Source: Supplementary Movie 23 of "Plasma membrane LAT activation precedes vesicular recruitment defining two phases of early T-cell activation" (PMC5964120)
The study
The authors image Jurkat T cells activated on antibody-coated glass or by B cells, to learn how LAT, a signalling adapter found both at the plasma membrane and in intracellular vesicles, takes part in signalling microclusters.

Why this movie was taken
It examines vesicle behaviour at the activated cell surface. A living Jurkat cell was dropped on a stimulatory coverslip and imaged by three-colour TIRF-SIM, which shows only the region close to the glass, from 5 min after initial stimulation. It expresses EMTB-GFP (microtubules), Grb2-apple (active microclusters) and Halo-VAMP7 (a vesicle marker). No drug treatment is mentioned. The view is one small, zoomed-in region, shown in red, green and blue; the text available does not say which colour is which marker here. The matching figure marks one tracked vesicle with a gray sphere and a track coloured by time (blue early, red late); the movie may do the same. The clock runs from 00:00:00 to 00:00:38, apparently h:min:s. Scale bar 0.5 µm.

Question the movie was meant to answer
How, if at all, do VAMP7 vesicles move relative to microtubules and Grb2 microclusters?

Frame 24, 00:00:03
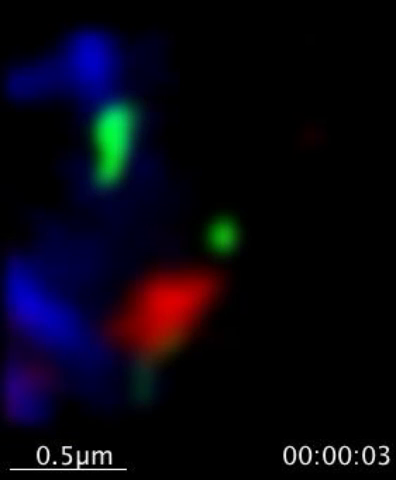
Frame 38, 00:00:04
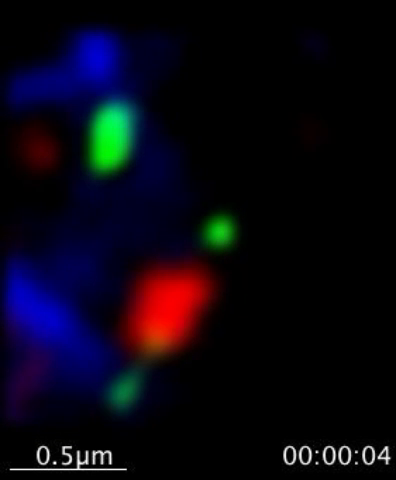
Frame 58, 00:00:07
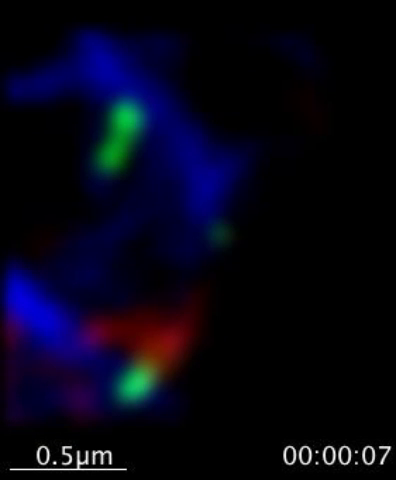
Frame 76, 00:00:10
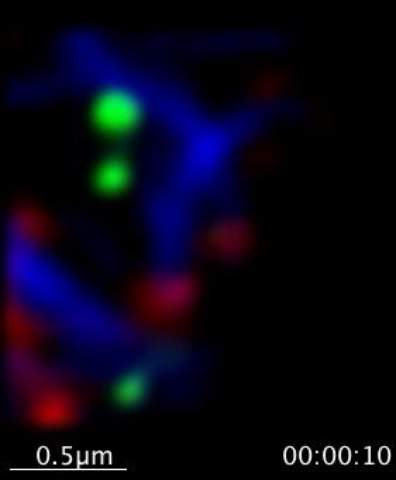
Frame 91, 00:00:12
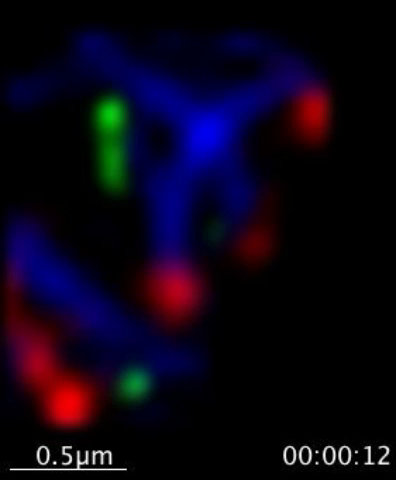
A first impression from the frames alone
A weak Grb2 site flickers on and off at one fixed position, which microtubules and VAMP7 also visit. Seen: a small Grb2 spot is bright at 3 to 4 s and faint at 5 to 8 s. It is visible against a VAMP7 vesicle near 10 to 12 s, brighter again at 16 s, and faint at 17 to 18 s and 20 to 23 s. By eye its position varies by only about 0.05 µm. The notes treat these as separate appearances. A microtubule becomes visible up to this point at 7 s, a VAMP7 vesicle sits there around 10 to 12 s, and the second strand passes or ends there at 20 to 23 s. Very faint Grb2 may recur there around 29 to 33 s, but I am unsure. Inference: a sub-resolution signalling site or membrane contact point may persist after visible Grb2 is lost, repeatedly rebinding Grb2 and catching microtubule ends or vesicles.

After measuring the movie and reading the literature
A fading Grb2 cluster dims and returns in place
A small signalling-protein spot that seems to flicker at one point in this clip is what is left of an ordinary cluster that was steady there before the clip begins; 41 of 200 clusters in the same cell also dimmed and came back in place, and whether this is real protein turnover or partly imaging noise is not settled.

What is missing comes first: this cell has no LAT, TCR or ZAP-70 channel, no raw data, and no noise-matched control, so the cause of the flicker is inferred. The main Supplementary Information PDF was not opened.

Grb2 binds phosphorylated LAT and marks active microclusters. The first reader saw a faint Grb2 spot blinking at one point that a microtubule and a VAMP7 vesicle also reached, and proposed a lasting hidden site.

The spot is real and stays put. Green is Grb2. The movie holds about 40 distinct acquisitions; a spot could be fitted in 23, with a positional SD of 20 nm per axis. Random discs contain Grb2 maxima in 1.5 acquisitions on average. Amplitude runs from near zero to 206 display units, so a camera defect is very unlikely. Some of the faintest values coincide with a red vesicle and may be colour mixing.

The whole-cell movie changes its meaning. I located the crop in Movie 21, which has ten earlier acquisitions. A Grb2 cluster sat here for eight of them, dropped from 44 to 5 in one step, stayed dim for five, returned to 43, then faded (images). So this one site is a declining microcluster with a return, and Movie 23 begins in its dim phase.

It is not exceptional in this cell. In the stricter test, 63 of 200 Grb2 sites lost most signal for two acquisitions and 41 came back in place, against 9% at shifted points; changes are not shared between neighbours. One of 11 nearest sites did fall together with ours. Dropout was rare for ZAP-70 in another cell (6 of 710) and for Grb2 in a nocodazole-treated cell (5 of 204). With one cell each, and this movie the noisiest (fast CV 0.30 against 0.05-0.10) and bleaching to 43%, noise may explain the contrast.

The contact idea fails. Visits occur, but 64% of pixels in the region receive both partners, and Grb2 followed neither during the first 25 acquisitions; the correlation over all 40 reflects shared late fading.

Inference (about 0.55): Grb2 is lost and partly regained on a persistent receptor or LAT site. Noise with display clipping (0.30) and local membrane movement (0.12) remain.

The paper shows the spot, unmarked, in Fig. 5i; the passages I read do not mention dropout and return. The nearest paper opened, PMC9718779, reports transient LAT condensates that can dissolve while the receptor stays bound. Left as new is only recurrence at one spot, in one cell. The two movies' clocks differ 1.8-fold for the same acquisitions, so seconds need care.

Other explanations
1. Intensity noise: low signal, display clipping, bleaching and SIM reconstruction make a weak steady spot flicker (0.30 as main cause). For: fast CV 0.30 against 0.10 (Movie 24) and 0.05 (Movie 16), bleaching to 43%. Against: a fall from 44 to 5 lasting five acquisitions and a return to 43 is large and sustained. A noise-matched test was not run.
2. Local membrane or cluster movement in the evanescent field (0.12). For: blue and red at the site also fell, though colour mixing could do that; one site 41 px away fell at the same time. Against: 9 of 11 nearest sites kept 0.85-1.4 of their brightness. Cannot be excluded without a membrane marker.
3. Camera-fixed or reconstruction-pattern spot (<0.02). Against: amplitude 2-206, 20 nm jitter, ordinary cluster there earlier.
4. Bleed-through from EMTB-GFP or VAMP7: unlikely in the bright phases, when red and blue are low; possible for the faint values at 9-11 s.
5. Special hub for microtubule ends and vesicles (<0.05): visits are as expected for this crowded region, and dropout is not confined to the central, microtubule-rich zone (21 of 52 central, 42 of 148 peripheral sites).

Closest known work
Nearest, PMC9718779 (opened, passages read): LAT condensates form near a bound TCR, last about 30 s on average and can dissipate before the receptor unbinds; Grb2 clusters with the same delay. Same: transient local clusters at a receptor site. Differs: primary mouse cells at very low antigen; no repeated return at one site in the passages read.
PMC6336795 (opened, passages read): Grb2-apple and other LAT partners dissociate from microclusters at different rates. Differs: no return in the passages read.
PMC7870797 (opened, passages read): review of slow Grb2 loss and microcluster disassembly via c-Cbl.
PMC12071625 (not opened, abstract only): single LAT molecules assemble into immobile signalling entities.
PMC5964120 (source, passages read): stable ZAP-70 and transient vesicle-linked LAT flares.
Left as new: only the return of Grb2 signal at the same spot, counted in one cell.

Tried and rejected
Camera or SIM pattern: rejected by intensity range, jitter and the earlier cluster. Cell-wide focus or lamp change: rejected (median ratio 0.98; neighbour correlations near 0). Grb2 following microtubule or vesicle arrival: no correlation in the first 25 acquisitions. Site as a special meeting point: 64% of tested pixels are visited by both. A looser dropout test gave 140 of 200 dropped, 113 returned, and 26% return at shifted points; it was replaced by one needing two consecutive acquisitions. Threshold changes on that test gave 51-80 dropped and 30-56 returned in Movie 21, against 5-11 and 2-5 in Movie 24. The first Movie 24 analysis grouped frames wrongly and was redone. Not run: noise-matched comparison of the movies; Supplementary Information PDF.

